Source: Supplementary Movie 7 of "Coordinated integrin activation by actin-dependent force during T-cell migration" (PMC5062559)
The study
The authors insert a FRET tension-sensor module (donor mTFP1 and acceptor mVenus joined by an elastic linker) into the cytoplasmic tails of the integrin LFA-1 (subunits αL and β2), express it in Jurkat T cells, and image the cells live by TIRF at 37 °C as they migrate on coated glass.

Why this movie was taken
It is a technical check of the image processing. Repeated laser excitation can bleach the fluorophores and alter the FRET ratio (FRET emission divided by donor emission). The same cell on ICAM-1 is shown twice: left without, right with photobleach correction, which fits an exponential to the cell's average ratio over time and adjusts it relative to the first time point. Colour is the FRET ratio in an inverted heat map: bluer means higher ratio, warmer means lower. The frame label reads 'TS8', a construct name the paper does not define. Clock 0 to 330 s, about 15 s per distinct frame. Scale bar 5 µm.

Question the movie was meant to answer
How does the displayed FRET ratio behave over time with and without the correction?

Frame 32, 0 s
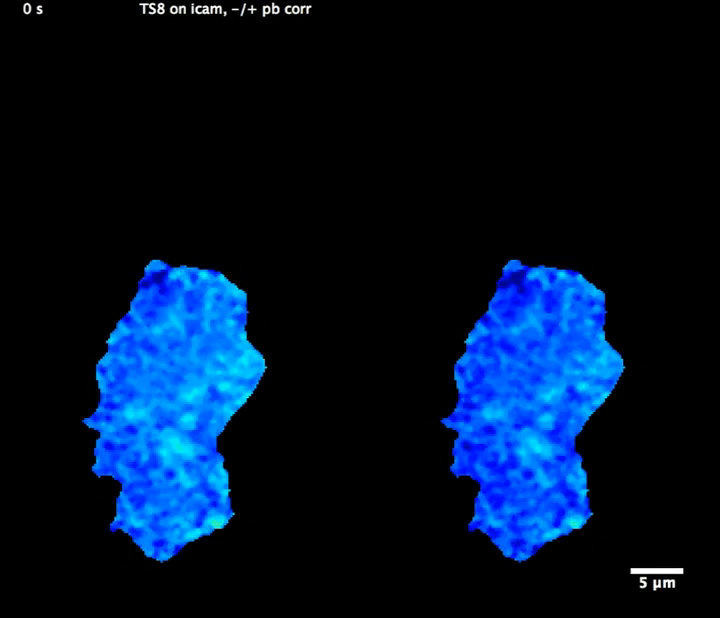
The system is a Jurkat T cell gripping ICAM-1-coated glass through LFA-1, the αLβ2 integrin. In migrating T cells, ligand-bound LFA-1 couples through talin and kindlin to actin, and force falls on the β2 tail, not the αL tail, at about 1-2 pN (PMC5725580). The study's other movies show this same cell labelled b2-TS8, so the sensor sits in the β2 tail. A sensor there should stretch under load, separating mTFP1 from mVenus and lowering FRET. Bleached mVenus can no longer accept energy, so acceptor bleaching would also lower the ratio and mimic rising tension; this movie tests whether correcting the cell-average trend removes such a drift.

At the start the cell is well spread, with an adherent footprint nearly 30 µm long and small projections on one flank. A single frame cannot say which end leads. The ratio is high almost everywhere, but the flank with projections already reads higher than the bulging flank, and modestly lower patches lie near the waist and at one end. Where TS8 sits within the tail, and so how much force it bears, is not given, so I would not read these differences as force.

The two versions share this pattern, but the corrected one already reads slightly higher. No bleaching has accumulated between frames yet, so this offset probably comes from the fit or its scaling, and each version's trend should be judged against its own start.

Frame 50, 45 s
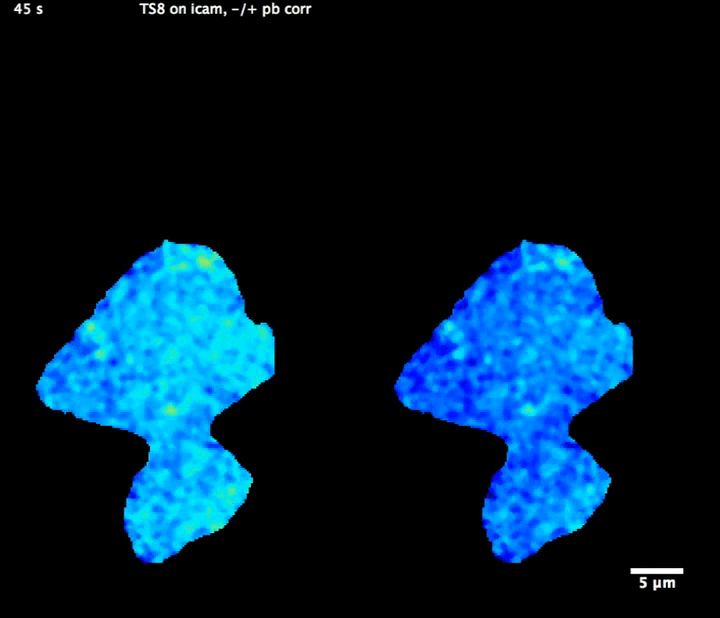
The T cell spreads and remodels its adhesion: its footprint grows about 30% in the first 15 s, from 330 to nearly 430 µm², as both flanks push out, then shrinks back part of the way. The flank that carried small projections sends out a lobe, advancing nearly 4 µm in those 15 s before it slows, thins to a finger and broadens into a wedge. The end beyond it gains about 2 µm, mostly after 15 s. Actin polymerization probably drives this, with new LFA-1–ICAM-1 bonds holding the membrane down, while bond release and myosin contraction could narrow the waist from roughly 9 to 6 µm. The opposite flank swells, then partly withdraws; its straight border looks like a crop limit, so its true extent is unknown.

Without correction, the ratio falls across nearly the whole footprint, about 80% of it within 30 s. The corrected ratio also falls, by about half as much and mostly in the first 15 s, so the correction leaves part of the early drop. A single exponential may be too slow for fast initial mVenus bleaching, but the cell spread in the same 15 s, so some real rise in LFA-1 load cannot be excluded.

The new lobe keeps a higher ratio than the cell body in both versions. That flank already read higher at the start, and signal at the cell's edge is noisier than in its middle, so low LFA-1 load in new adhesions is only one possibility.

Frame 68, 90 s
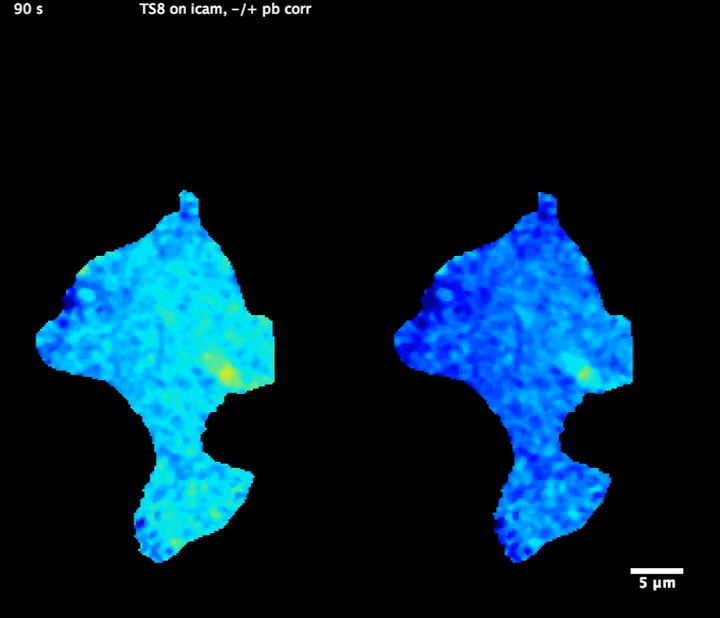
The T cell now shows a direction: it extends the end farthest from the waist while the lobe beyond the waist stays anchored, so the footprint stretches from about 31 to 36 µm. The leading margin moves in steps, about 2 µm, then less than 1, then a narrow protrusion of more than 2 µm. The flank wedge shifts its tip forward and withdraws its rear border, and the waist lengthens and thins from 6 to just over 4 µm. Actin growth in front and myosin contraction behind probably stretch the cell because LFA-1 bonds at the rear release slowly.

Without correction the cell body's ratio drifts lower, but more slowly than before, as a bleaching exponential would; the corrected average stays nearly steady. A low-ratio patch beside the waist on the cropped flank strengthens by 75 s and elongates by 90 s in both versions. A whole-cell correction cannot erase such local differences; loaded LFA-1 could explain it, but so could sensor in internal membranes.

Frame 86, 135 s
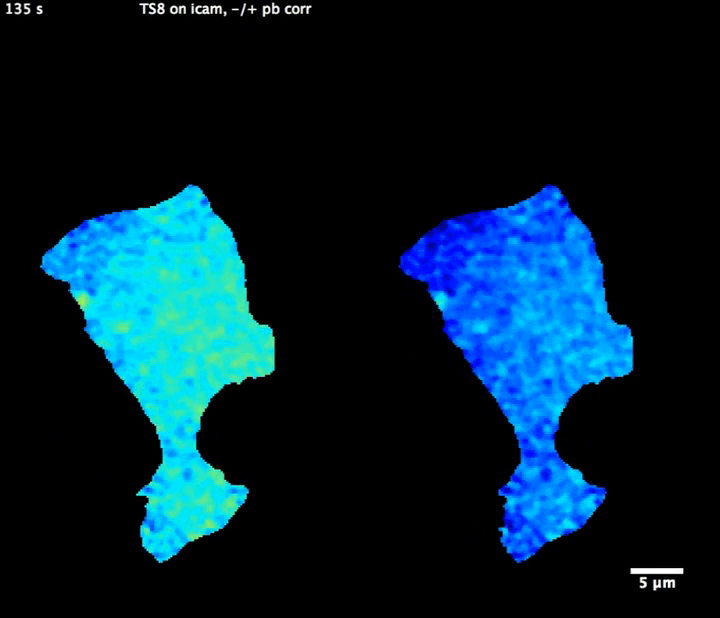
The T cell now pauses at its front and reorganizes sideways. The narrow protrusion gains only about 0.5 µm by 105 s, then stalls as the membrane beside it fills in to make a broader margin. The flank wedge sweeps roughly 7 µm forward while its rear border withdraws 5-6 µm, leaving a straight trailing edge, so LFA-1 bonds probably form at its forward side and release behind. The tip of the rear lobe stays anchored and the lobe shrinks only slightly, while the waist thins to about 3 µm, mainly after 120 s. Much of the fine raggedness on the lobe's side appears only in the corrected version, so it is not evidence of torn attachments.

Without correction the ratio keeps drifting lower, no more slowly than in the previous 45 s, whereas the corrected average holds steady. Bleaching has therefore not visibly slowed further. The low-ratio patch by the waist disperses by 105 s in both versions, which argues against a stable loaded adhesion; a moving internal membrane or brief adhesion remains possible. A low-ratio spot now lies near the wedge's trailing border at 120 s and on it at 135 s, again in both versions. It could be LFA-1 loaded just before release, or noise at a thin edge. The advancing wedge keeps a higher ratio than the body, perhaps because its LFA-1 is newly engaged and little loaded, though weak signal could contribute.

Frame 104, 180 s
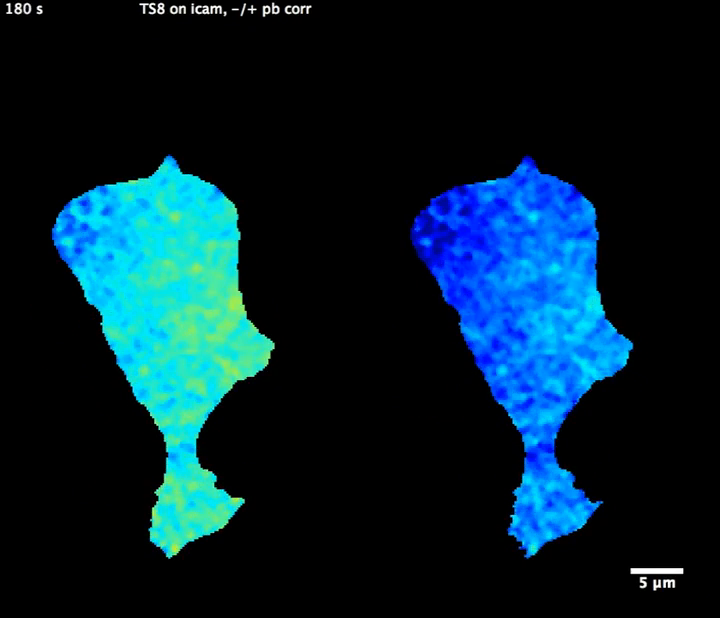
The T cell resumes advancing and turns two separate protrusions into one broad front. The leading margin barely moves until 150 s, then gains about 0.5 µm, and by 180 s sends out a short spike reaching about 2.5 µm further. The flank wedge rounds up and advances about 3 µm, erasing most of the hollow between it and the tip. Branched actin growth could broaden the front, with new LFA-1 bonds holding it down. The opposite bulge shrinks from the crop limit to a point. The rear tip yields only about 0.5 µm while the lobe around it loses about a fifth of its contact area, so the cell peels the lobe's sides before its tip and the footprint stretches to about 39 µm.

The uncorrected ratio drifts lower again at a similar pace, whereas the corrected average stays nearly steady. Both versions retain a gradient, highest in the former wedge and lower toward the bulge, and steeper than at the start. The thin waist stays relatively high, while the anchored rear lobe reads as low as the body or slightly lower. Whole-cell stretch therefore does not simply predict low FRET. Loaded LFA-1 in the anchored lobe is one explanation, but local differences in signal could produce the same contrast.

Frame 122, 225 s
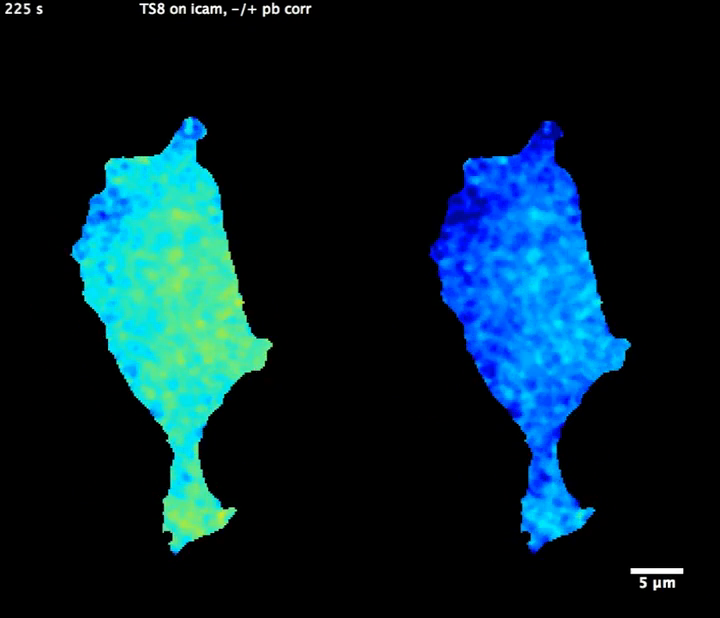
The T cell abandons its broad front and polarizes around one narrow leader, while its rear stays anchored. The spike extends about 3 µm by 195 s, gains under 1 µm more by 210 s, then stalls as its base and tip widen. Actin polymerization probably pushed it out, with later LFA-1 adhesion to ICAM-1 broadening the contact. The former wedge withdraws almost 2 µm and the front of the body narrows from about 18 to 14 µm, while the rear tip yields only about 0.4 µm, so the cell stretches to nearly 42 µm. The neck extends into the shrinking rear lobe, consistent with contraction peeling its sides before its tip. The square gap in the flank at 195 s closes by 210 s and is probably masking, not retraction.

Without correction the body's ratio slips slightly further; the corrected average changes little. The spike reads high in both, but it breaks up at 195 s in the corrected version only, which suggests weak signal there and makes low LFA-1 load an insecure reading.

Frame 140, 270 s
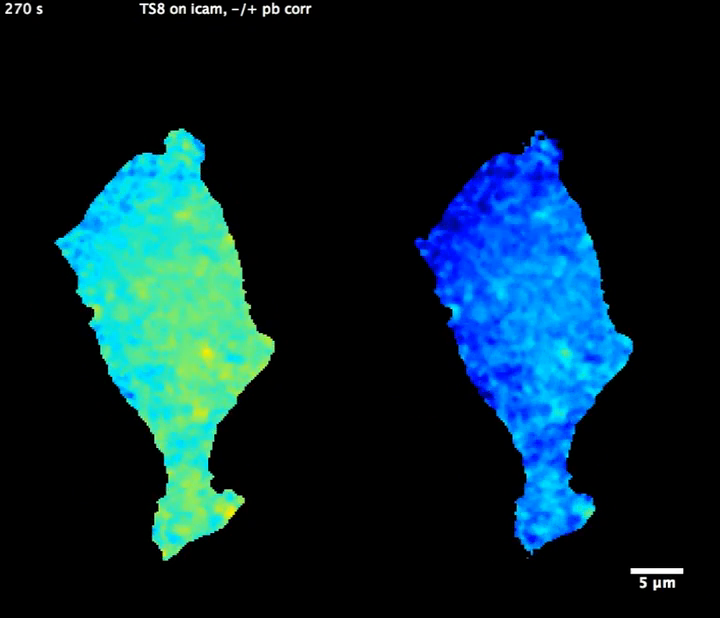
The T cell stops advancing and spreads sideways while regaining contact at its rear. The leading spike merges into a broader triangle by 240 s, pulls back almost 2 µm by 255 s, then recovers under 1 µm as a rounded knob, probably because its few LFA-1 bonds hold it poorly against retrograde flow and membrane tension. After 240 s the flank pushes a point out about 1.3 µm. The neck widens from just over 2 to nearly 4 µm, and the rear lobe regains a quarter or more of its contact area, its tip slipping back less than 0.5 µm; contraction may have eased, or membrane settled back onto ICAM-1. Peeling at the rear is therefore intermittent rather than steady.

Without correction the ratio keeps falling by about as much as in the previous 45 s, so the drift has not levelled off; the corrected average stays nearly level, and both keep the flank-to-bulge gradient. A low-ratio spot beside the bulge appears at 240 s, fades, and strengthens again in nearly the same place in both versions. It could be locally loaded LFA-1 or sensor in an internal compartment. The leading tip has lost its consistently high ratio, so that signal was not a stable feature of the front.

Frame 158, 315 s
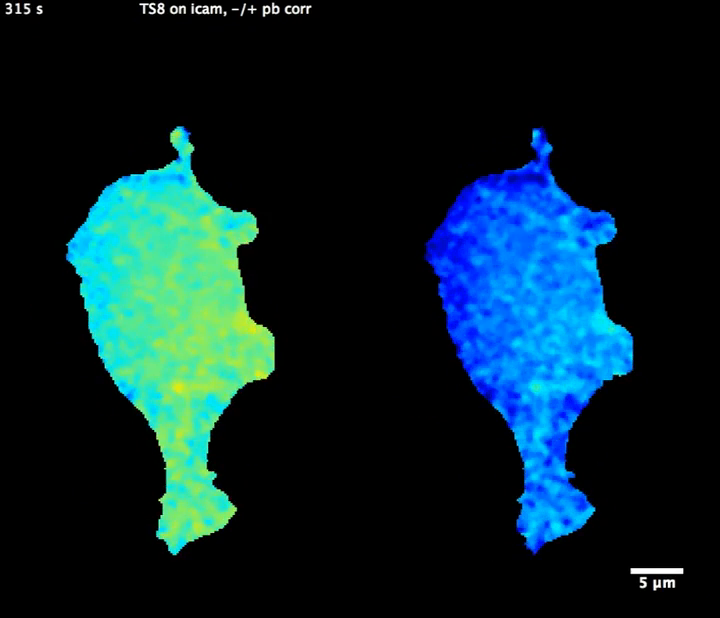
The T cell gives up its single front and sends out a new protrusion from the flank above the bulge. Between 285 and 300 s this flank advances about 2 µm, then about 1 µm more as it rounds up, probably a burst of actin growth that slows. The old front's shoulder withdraws nearly 2 µm, mostly by 300 s, and the opposite point retracts about 1 µm. The knob makes one last gain of about 1 µm by 300 s, then shrinks back almost as far on a stalk that thins to about 1 µm, so it was still growing while the membrane beside it withdrew, and a few LFA-1 bonds probably hold it now. The bulge re-expands to the crop limit. The rear tip yields only about 0.5 µm, so the tail remains anchored.

Without correction the ratio is still falling at nearly the earlier pace, which does not fit a bleaching curve that has reached a plateau; the corrected average holds steady. Both keep the flank-to-bulge gradient. The low-ratio spot shifts about 1 µm by 285 s and is gone by 300 s, which argues against a fixed, loaded adhesion. The new protrusion starts with a higher ratio than the adjacent body, then becomes mixed: LFA-1 might be loading, but noise could do this.

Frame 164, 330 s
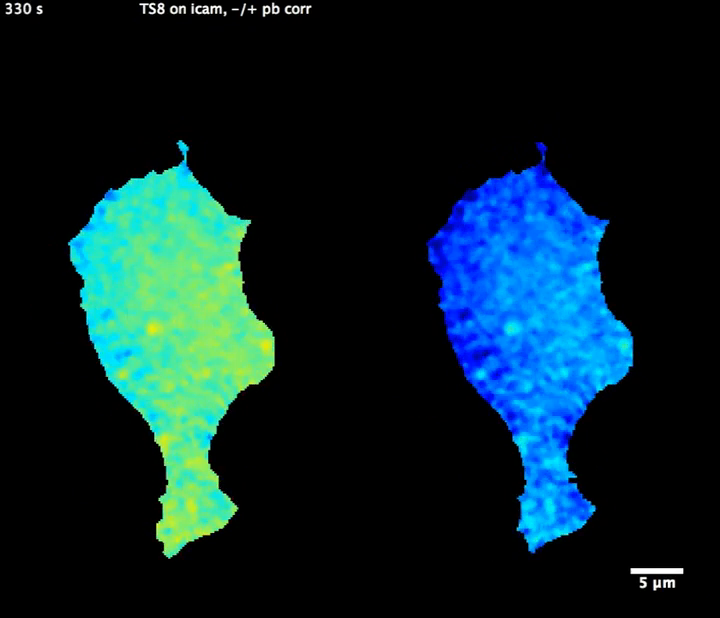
The T cell is drawing in its small protrusions while its body and tail stay put. The stranded knob shrinks and slips back about 1.3 µm on a stalk now at the limit of what can be resolved, so the few LFA-1 bonds probably holding it are giving way. The new flank protrusion also fails: its rounded end collapses to a point and withdraws about 0.7 µm, as expected if actin growth stopped before adhesion to ICAM-1 matured. The rear tip barely moves.

Neither ratio changes clearly within these 15 s. Over the movie, the uncorrected average fell by about a fifth of the display scale, nearly a third of that in the first 45 s and the rest as a slow drift that never reached a plateau. The corrected average dropped by about 3% of the scale in the first 45 s and then stayed level. That fits bleaching with a fast early part the fit did not fully capture, but without an independent control it cannot exclude a real cell-wide rise in tension.

Low-ratio spots appear in mid-body and at the bulge in both versions. The correction amounts to a nearly uniform shift of the ratio map, so local contrast is bound to survive it and is not thereby confirmed. Loaded LFA-1 or internal membrane could cause the spots. The persistent flank-to-bulge gradient could be biological, but uneven illumination or channel misalignment could produce it too.

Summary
A migrating T cell binds ICAM-1 through LFA-1, pushes its front out with actin and must release adhesions behind. The β2-tail sensor should lose FRET when stretched, but acceptor bleaching can lower the ratio too. This cell began about 30 µm long, spread by about 30% in area within 15 s, pushed out a flank lobe and began to narrow at the waist by 45 s. By 90 s it was extending away from the waist, stretching to about 36 µm. It merged its protrusions into a broad front by 180 s, then sent out one narrow leader and reached about 42 µm by 225 s. Advance stalled after 210 s. The leader became a knob stranded on a thinning stalk, and a new flank protrusion that appeared by 300 s failed by 330 s. The rear tip moved less than about 1 µm overall, so the cell stretched more than it travelled. Probably LFA-1 bonds held the tail while actin drove the front; neither was imaged directly.

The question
Without correction, the ratio falls across the whole cell by about a fifth of the display scale: nearly a third of the fall comes in the first 45 s, and the rest as a slow, almost linear drift that is still running near the end. With correction, the average drops about 3% of the scale in the first 45 s, then stays level to 330 s. The correction behaves as a nearly uniform shift that grows with time, so the low patch at 90 s and the flank-to-bulge gradient survive it by construction. The movie answers clearly how the display behaves, but only partly whether the correction is right: fitting the cell's own average enforces stability and could hide a real cell-wide change in tension. Bleaching rates themselves change with FRET, which makes exact correction very hard (PMC5607329), and the early drop it leaves behind coincides with fast spreading.

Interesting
1. The front advanced roughly 12 µm by 270 s while the tail stayed put, even as the rear lobe lost over half its contact area by 225 s and then regained some. Slow LFA-1 release or weak rear contraction could cause this. I am confident of the anchoring, not its cause. Interference reflection with a myosin reporter, ROCK inhibition, or acute LFA-1 blockade would test it.

2. The ratio is higher along one flank than toward the bulge from the first frame, and the difference roughly doubles by 180 s despite changing shape. LFA-1 load could differ between sides, but uneven illumination or misregistration is equally plausible. A cell carrying the F754A mutation in the sensor-bearing β2 tail shows a gradient of similar steepness in another of the study's movies, so a gradient alone is not a force signature. Confidence in a force reading is low. Rotating the field, flat-field calibration and a sensor that cannot bear force would separate these.

3. Low-ratio spots appear and vanish within tens of seconds: beside the waist at 75-90 s, near the wedge's trailing border at 120-135 s, near the bulge at 240-285 s, and in mid-body at 330 s. They could be briefly loaded LFA-1 clusters or trafficking vesicles. The waist patch stands out best from the background; the fainter ones could be noise. Both versions show them, but both share the same raw data. Vesicle markers, donor lifetime imaging and the same force-free control would help.

